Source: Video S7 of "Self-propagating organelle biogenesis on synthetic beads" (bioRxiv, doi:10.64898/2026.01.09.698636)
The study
The authors inject 1 µm synthetic beads, coated with nanobodies that capture a chosen tagged centrosome protein, into living early (syncytial) Drosophila embryos. They film how the beads behave compared with the embryo's own centrosomes.

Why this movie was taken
To look at the cortical actomyosin network in an embryo containing beads. Anti-ALFA-nanobody beads were co-injected with mRNA encoding ALFA-Sas-6 and Ana2-ALFA, two core centriole assembly proteins; the ALFA tag is not fluorescent. The embryo expresses myosin light chain (MLC)-GFP (green, myosin) and Spd-2-mCherry (magenta, centrosome marker, also used to detect the beads). Single panel, centred on one bead (orange asterisk). White arrowheads follow an endogenous centrosome; cyan asterisks mark other objects the authors follow. Spinning-disk confocal, probably maximum projections. Time is min:s from the first image, taken about 20–30 min after injection; the clock runs 00:00 to 15:00, about 30 s per frame. Scale bar 5 µm.

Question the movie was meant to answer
How are cortical myosin and the Spd-2 signal arranged around the beads and the endogenous centrosomes, and does this change over time?

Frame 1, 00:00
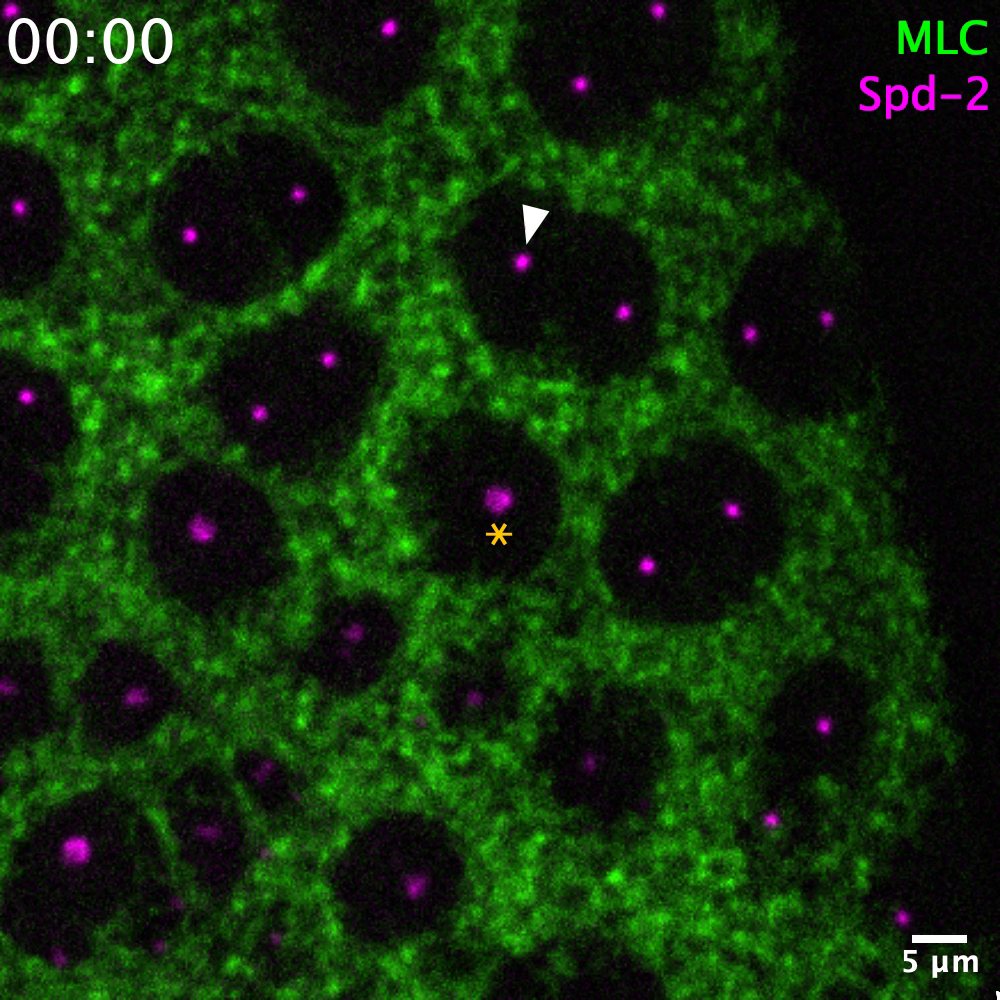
In the syncytial Drosophila embryo, nuclei share one cytoplasm and divide in near-synchrony beneath a common cortex. Each nucleus carries a centrosome pair, in which centrioles organise a pericentriolar scaffold that contains Spd-2 and supports microtubule nucleation. In other work, centrosomes direct the formation of branched-actin caps in the cortex above them, and myosin II is displaced to the cap borders. The experiment asks whether beads that capture Sas-6 and Ana2 can recruit Spd-2 and reorganise the cortex without a normal centrosome.

The endogenous centrosomes have already separated, lying about 10 µm apart as compact Spd-2 foci. Each pair, including the one with the arrowheaded centrosome, shares a broad, sometimes two-lobed myosin-poor domain, while MLC forms a punctate network between domains. Because cortical myosin normally falls during mitosis, this strong network suggests interphase or early prophase, although no nuclear marker confirms it.

The asterisked bead carries a broader Spd-2 signal and sits singly within its own myosin-poor domain, roughly 13 µm wide. Other single, bead-like objects also occupy clearings, and several of the dimmer ones have smaller clearings. The beads therefore appear able to pattern cortical myosin locally, probably through the centrosomal material they gather. One frame cannot show whether they create these clearings or whether the clearings follow the cell cycle.

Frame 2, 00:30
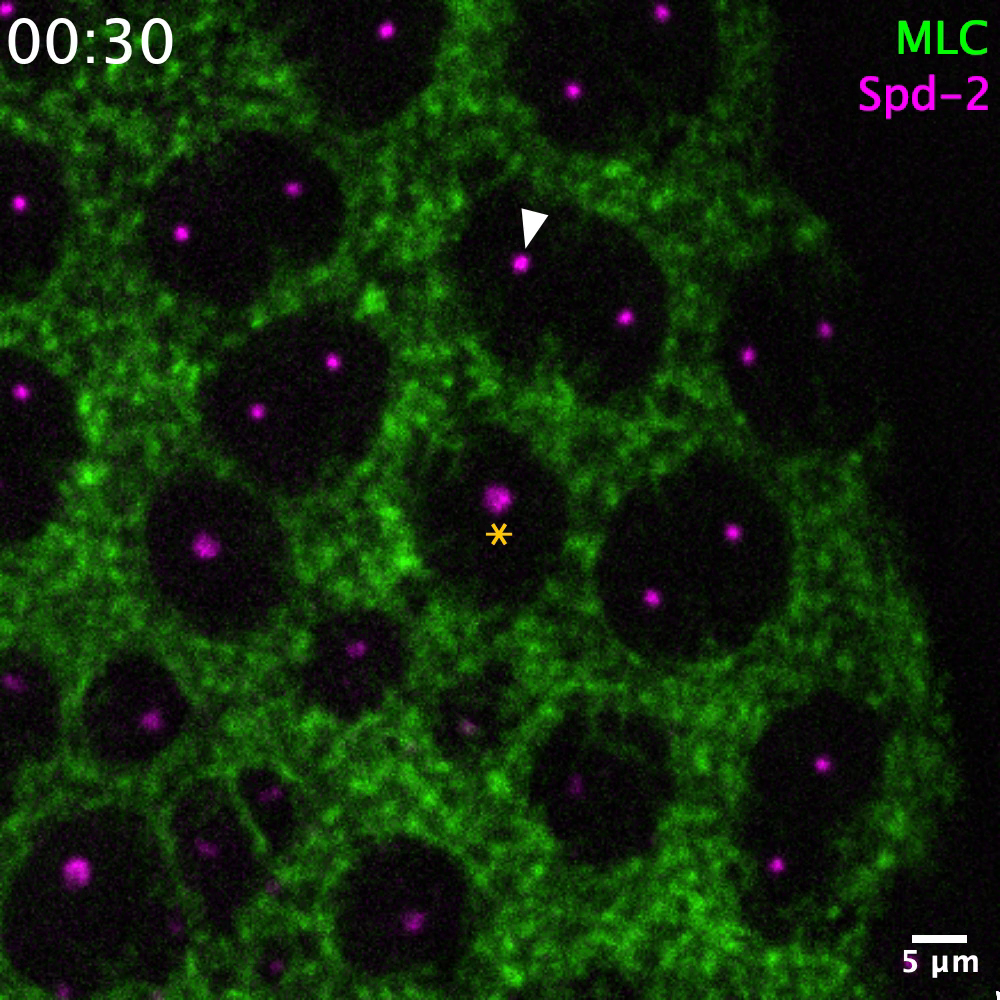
The myosin-poor domains expand modestly across the cortex in these 30 s, around beads as well as centrosome pairs. The asterisked bead's clearing lengthens by about 1–2 µm and a dimmer bead's ragged clearing becomes rounder, while near the embryo edge one centrosome pair comes to share a more continuous clearing. Centrosomes within pairs also move slightly further apart, mostly by less than 1 µm. Probably both structures help actin caps to grow and displace myosin towards their borders, as described for normal centrosomes, but actin is not labelled here.

The cortex is also moving. Relative to the centred bead, neighbours on the side with many dim beads shift away together by up to about 4 µm, whereas the arrowheaded centrosome barely moves. This uneven flow or stretching could account for part of the domain growth and centrosome separation. MLC remains a dense network between domains, but the network itself dims by roughly a tenth while endogenous Spd-2 foci keep their brightness, so myosin may already be leaving the cortex slowly. The bead's Spd-2 signal remains a single focus.

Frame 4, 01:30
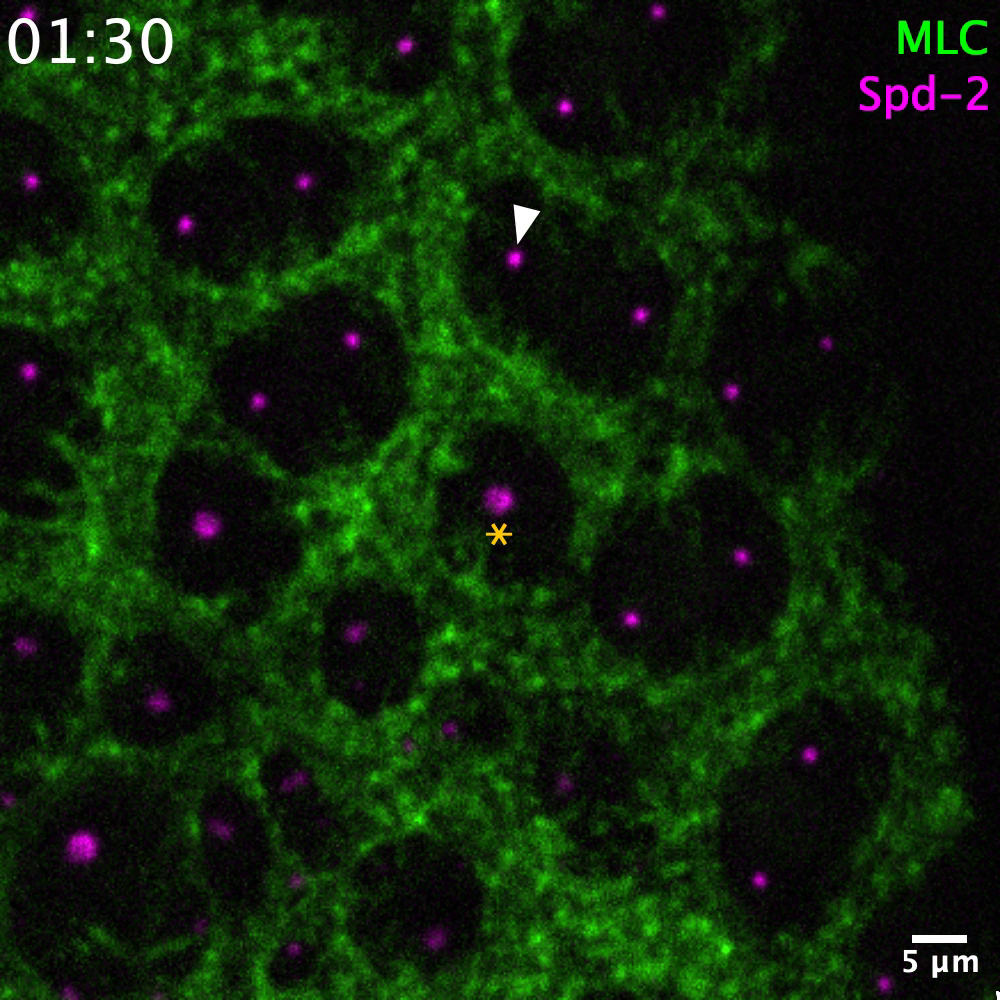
The centrosome pairs are now separating clearly. Most move about 1.5–2 µm further apart in this minute: the arrowheaded pair goes from about 10.5 to 12.5 µm, and only the pair furthest from the embryo edge barely changes. Because pairs oriented in different directions all lengthen, cortical drift alone is an unlikely cause. Microtubule motors and cortical actomyosin, known to separate centrosomes before spindle assembly, are probably at work. Each bead's Spd-2 signal remains a single focus, with no partner to separate from.

MLC between domains is shifting from a mostly punctate mesh to straighter strands along domain borders, probably as neighbouring caps crowd the network. Clearings around two dim beads beside the asterisked one enlarge, but MLC puncta invade another dim bead's clearing, and strands enter a few others. The asterisked bead's domain becomes slightly more compact, so its earlier lengthening was not sustained growth. Bead-associated clearings therefore persist, but their borders are continually remodelled.

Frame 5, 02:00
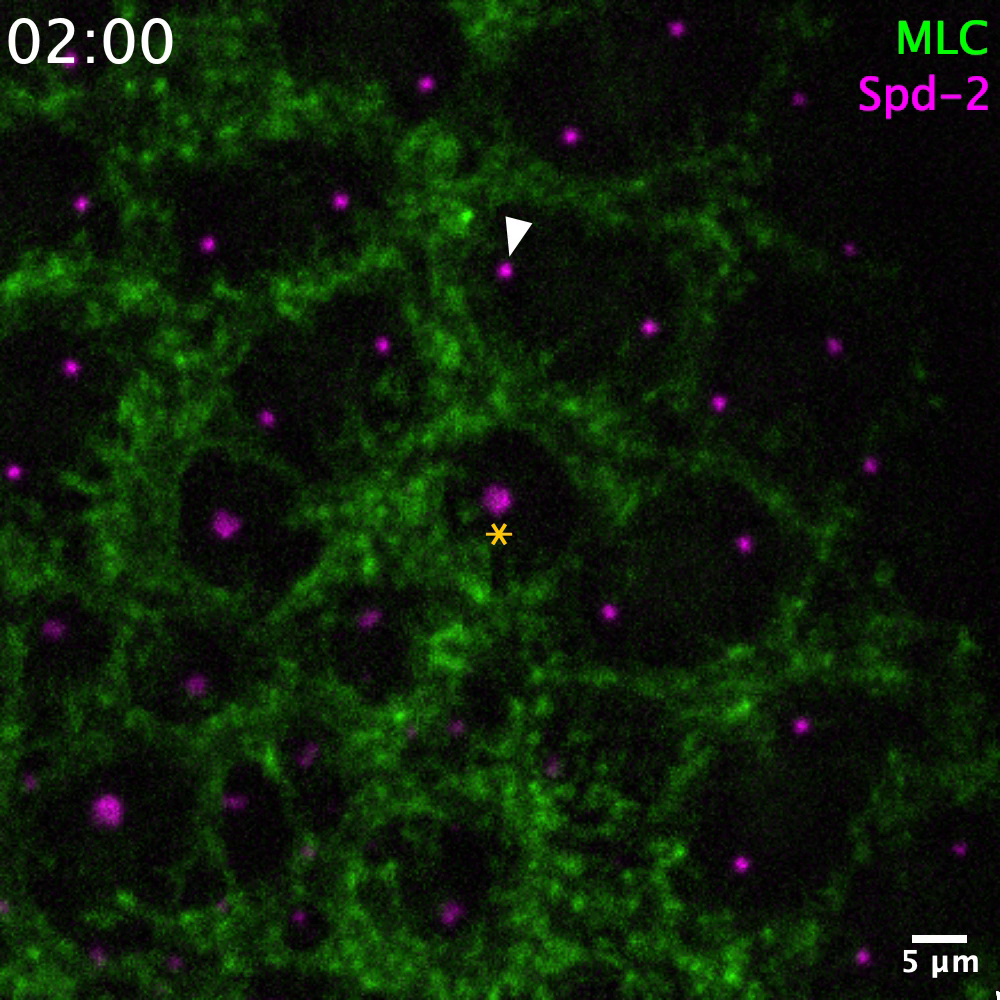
The embryo is probably moving into mitosis, as cortical myosin falls and centrosome pairs separate faster. Six pairs lengthen by about 1–2 µm in 30 s (the arrowheaded pair from 12.5 to about 14 µm), roughly double the average rate of the preceding minute. They do so while most surrounding beads and centrosome pairs shift up to 4–5 µm toward the asterisked bead, so cortical stretching cannot explain the separation. Motors are probably pushing the poles apart, but with neither nuclei nor microtubules labelled, this could be late spacing before spindle assembly or the first lengthening of spindles.

MLC dims over much of the cortex, and the straighter border strands seen at 01:30 break into patches. Centrosome-pair domains lose sharp edges, and an MLC patch appears inside one. Cdk1 is known to inhibit Rho-driven myosin contractility in starfish oocytes (PMC5636809), and the same brake could cause this loss; dim Spd-2 foci newly visible near the embryo edge suggest that a focal shift might contribute.

The asterisked bead and its bright neighbour keep clear domains and single Spd-2 foci. MLC fades less among the dim beads, but encroaches on some of their clearings.

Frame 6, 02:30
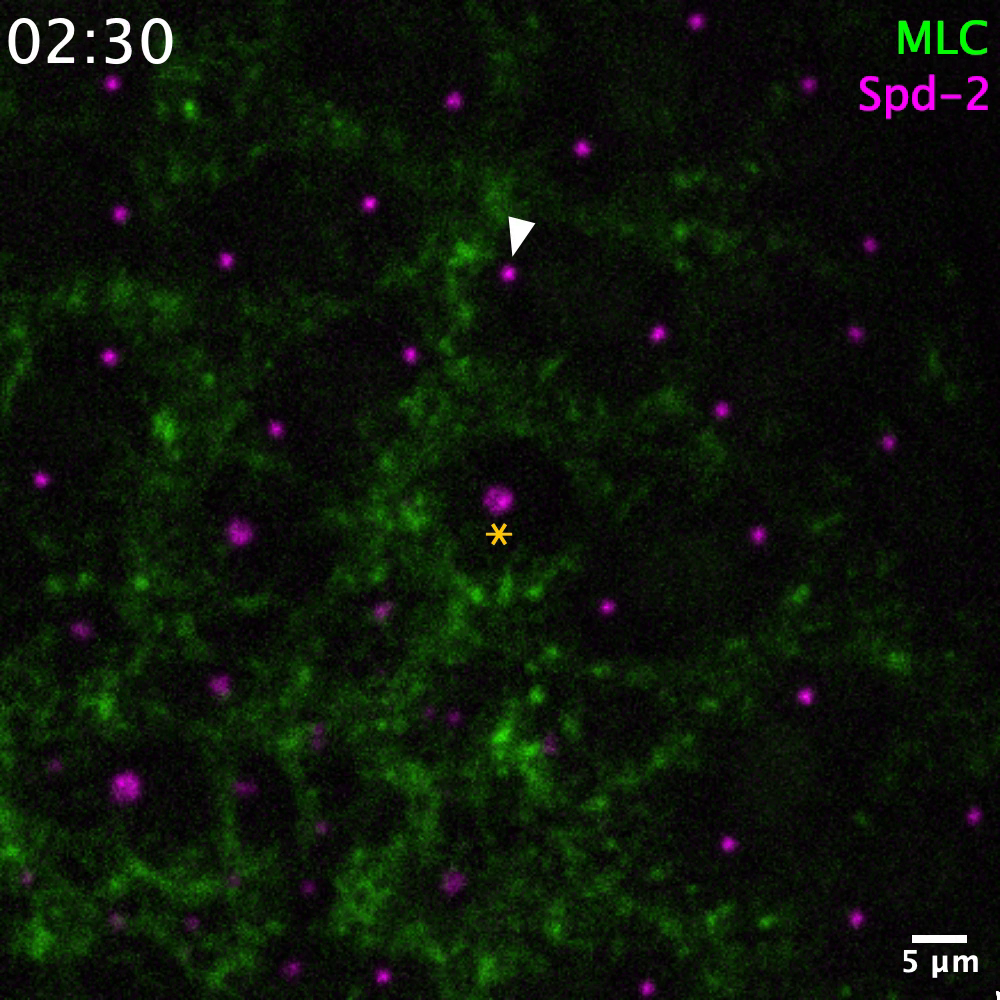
Cortical myosin is now being lost across most of the embryo surface, as expected if mitotic Cdk1 activity is shutting down Rho-driven myosin recruitment. The MLC network breaks into faint patches, and most centrosome-pair domains lose their borders. Spd-2 foci stay bright while MLC fades unevenly, so the focal shift raised at 02:00 is unlikely to be the main cause.

Loss is weakest among the dim beads and beside the asterisked bead, where short MLC strands remain. The asterisked bead still sits in a myosin-poor area, but its border is now incomplete. Its bright neighbour's clearing blends into the dimming cortex, so bead-linked patterning becomes harder to read as contrast falls.

Most centrosome pairs lengthen by another 1.3–2.2 µm, consistent with continuing motor-driven separation, whereas the arrowheaded pair slows (about 14.1 to 14.7 µm). The bright beads keep single Spd-2 foci. Cortical flow continues, though structures toward the embryo edge now move away from the asterisked bead.

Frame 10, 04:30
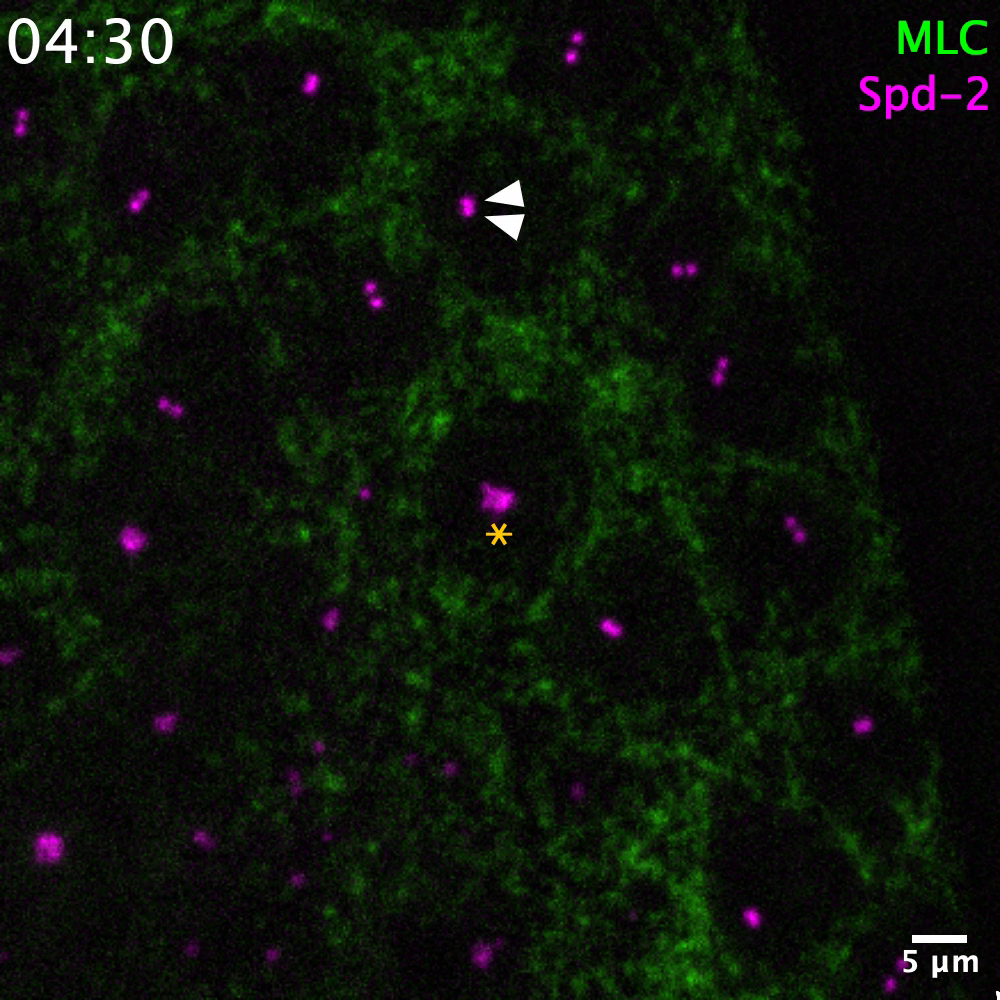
The embryo is now probably leaving mitosis. Cortical MLC reaches its minimum at about 03:30, then returns from 04:00, first near the embryo edge, as expected if falling Cdk1 activity restores Rho signalling. Spindle poles separate fastest before that return: the arrowheaded pair goes from 14.7 to about 16 µm by 03:00, jumps to about 20 µm by 03:30, then plateaus at 20–21 µm. This sudden lengthening resembles anaphase spindle elongation.

Centrosomes begin to split at about 03:30, and by 04:30 many are Spd-2 doublets 1–2 µm apart, including the arrowheaded one. Mother and daughter centrioles have probably disengaged, each organising its own scaffold.

The asterisked bead's Spd-2 brightens by almost half from 03:30 to 04:30 and becomes lobed rather than cleanly paired. As MLC returns, the network re-forms around a clearing about 13 µm wide, evidence that the bead helps re-establish it. A faint Spd-2 focus also appears near the bead and moves from about 7 to 12 µm away; its origin is unclear.

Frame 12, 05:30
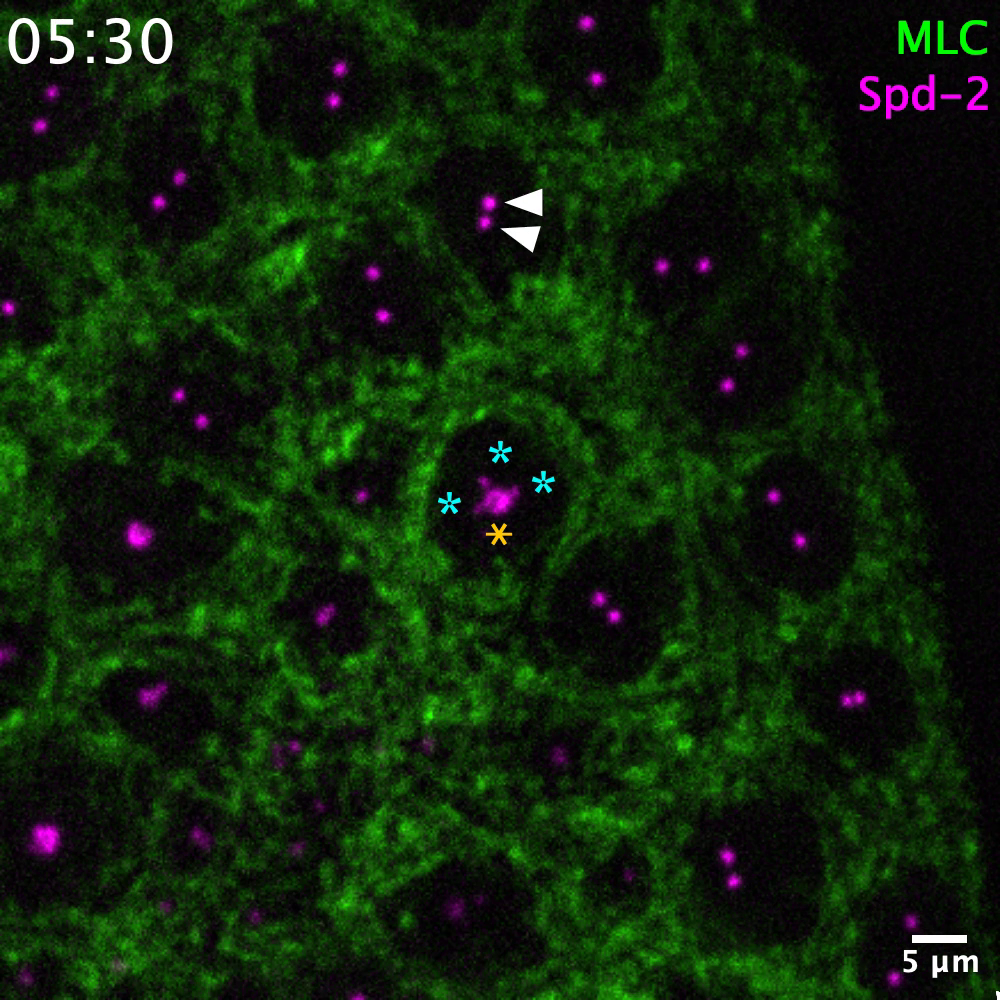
The embryo is entering the next interphase, as cortical MLC recovers strongly by 05:00 and again by 05:30, probably because Rho-driven contractility resumes as Cdk1 activity falls. The Spd-2 doublets become clearly separate centrosomes: pairs now span about 1–5 µm, typically near 3 µm, probably through motor-driven migration around each daughter nucleus, while the arrowheaded pair lags at about 2 µm. Each pair shares a myosin-poor domain, supporting the mitotic exit inferred at 04:30.

The asterisked bead's clearing stays about 12–13 µm wide but gains a curved, almost continuous MLC rim, much like those around centrosome pairs. Several other beads regain clearings too, so bead-linked patterning survives mitosis.

The asterisked bead's Spd-2 now extends into three projections of 1–2 µm, marked by the authors. They could be centriole-like units or scaffold being pulled off the bead by microtubules; none has detached. The faint focus nearby remains about 12 µm away, in its own small clearing.

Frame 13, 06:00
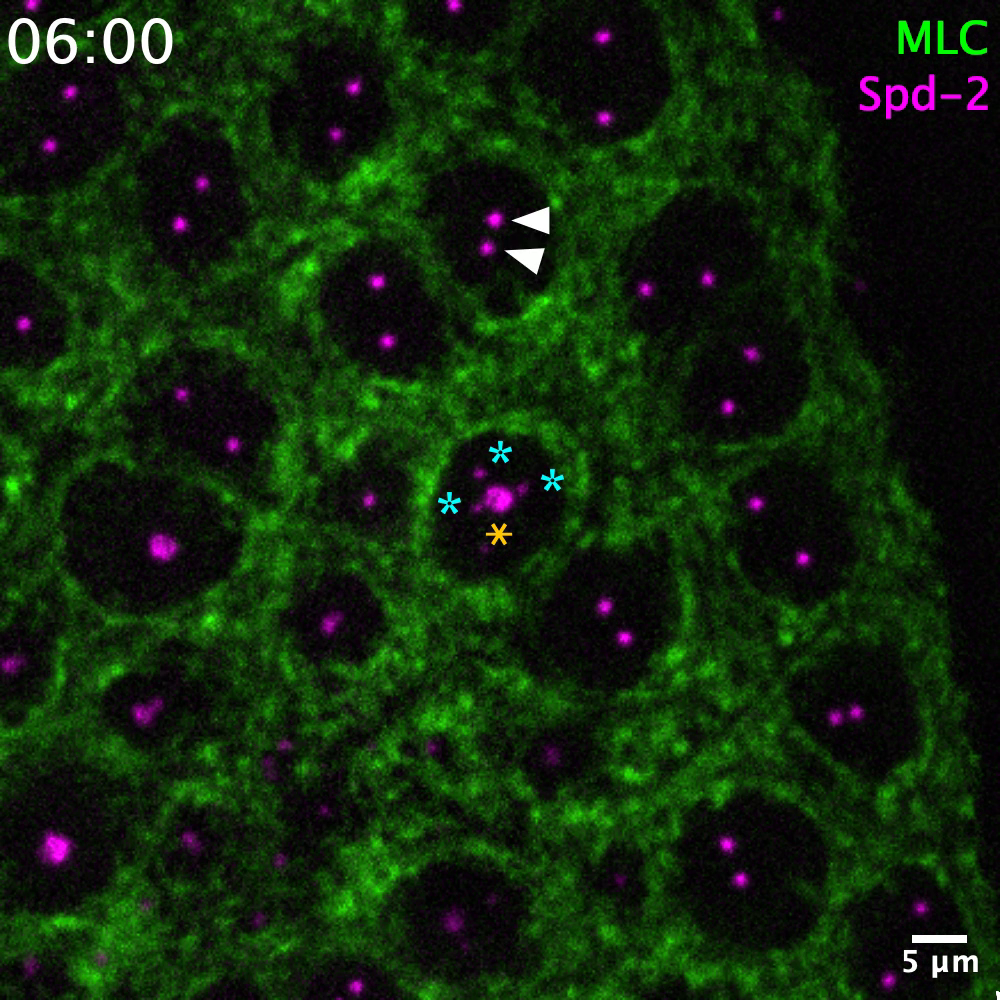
The asterisked bead is releasing small Spd-2-containing bodies while the endogenous centrosomes move apart. Its three projections become more discrete foci about 2–3 µm from the bead centre. The one furthest from the bead now looks detached, while the focus on the side of the faint neighbour still appears linked. A fainter fourth focus, not marked by the authors, lies about 4.6 µm away on the opposite side. All are dimmer than endogenous centrosomes, and the bead's remaining signal is rounder. Centriole-like units seeded by Sas-6 and Ana2 could be disengaging, but Spd-2 alone cannot exclude scaffold fragments pulled off by microtubules.

Endogenous pairs lengthen by about 1–3 µm in every orientation, favouring motor-driven migration around nuclei over cortical stretching. The arrowheaded pair opens from 1.8 to 2.7 µm.

MLC consolidates around rounder, better-defined clearings, probably as actin caps expand. The asterisked bead's stays about 12–13 µm wide, while its bright neighbour's regains a rim about 17 µm across.

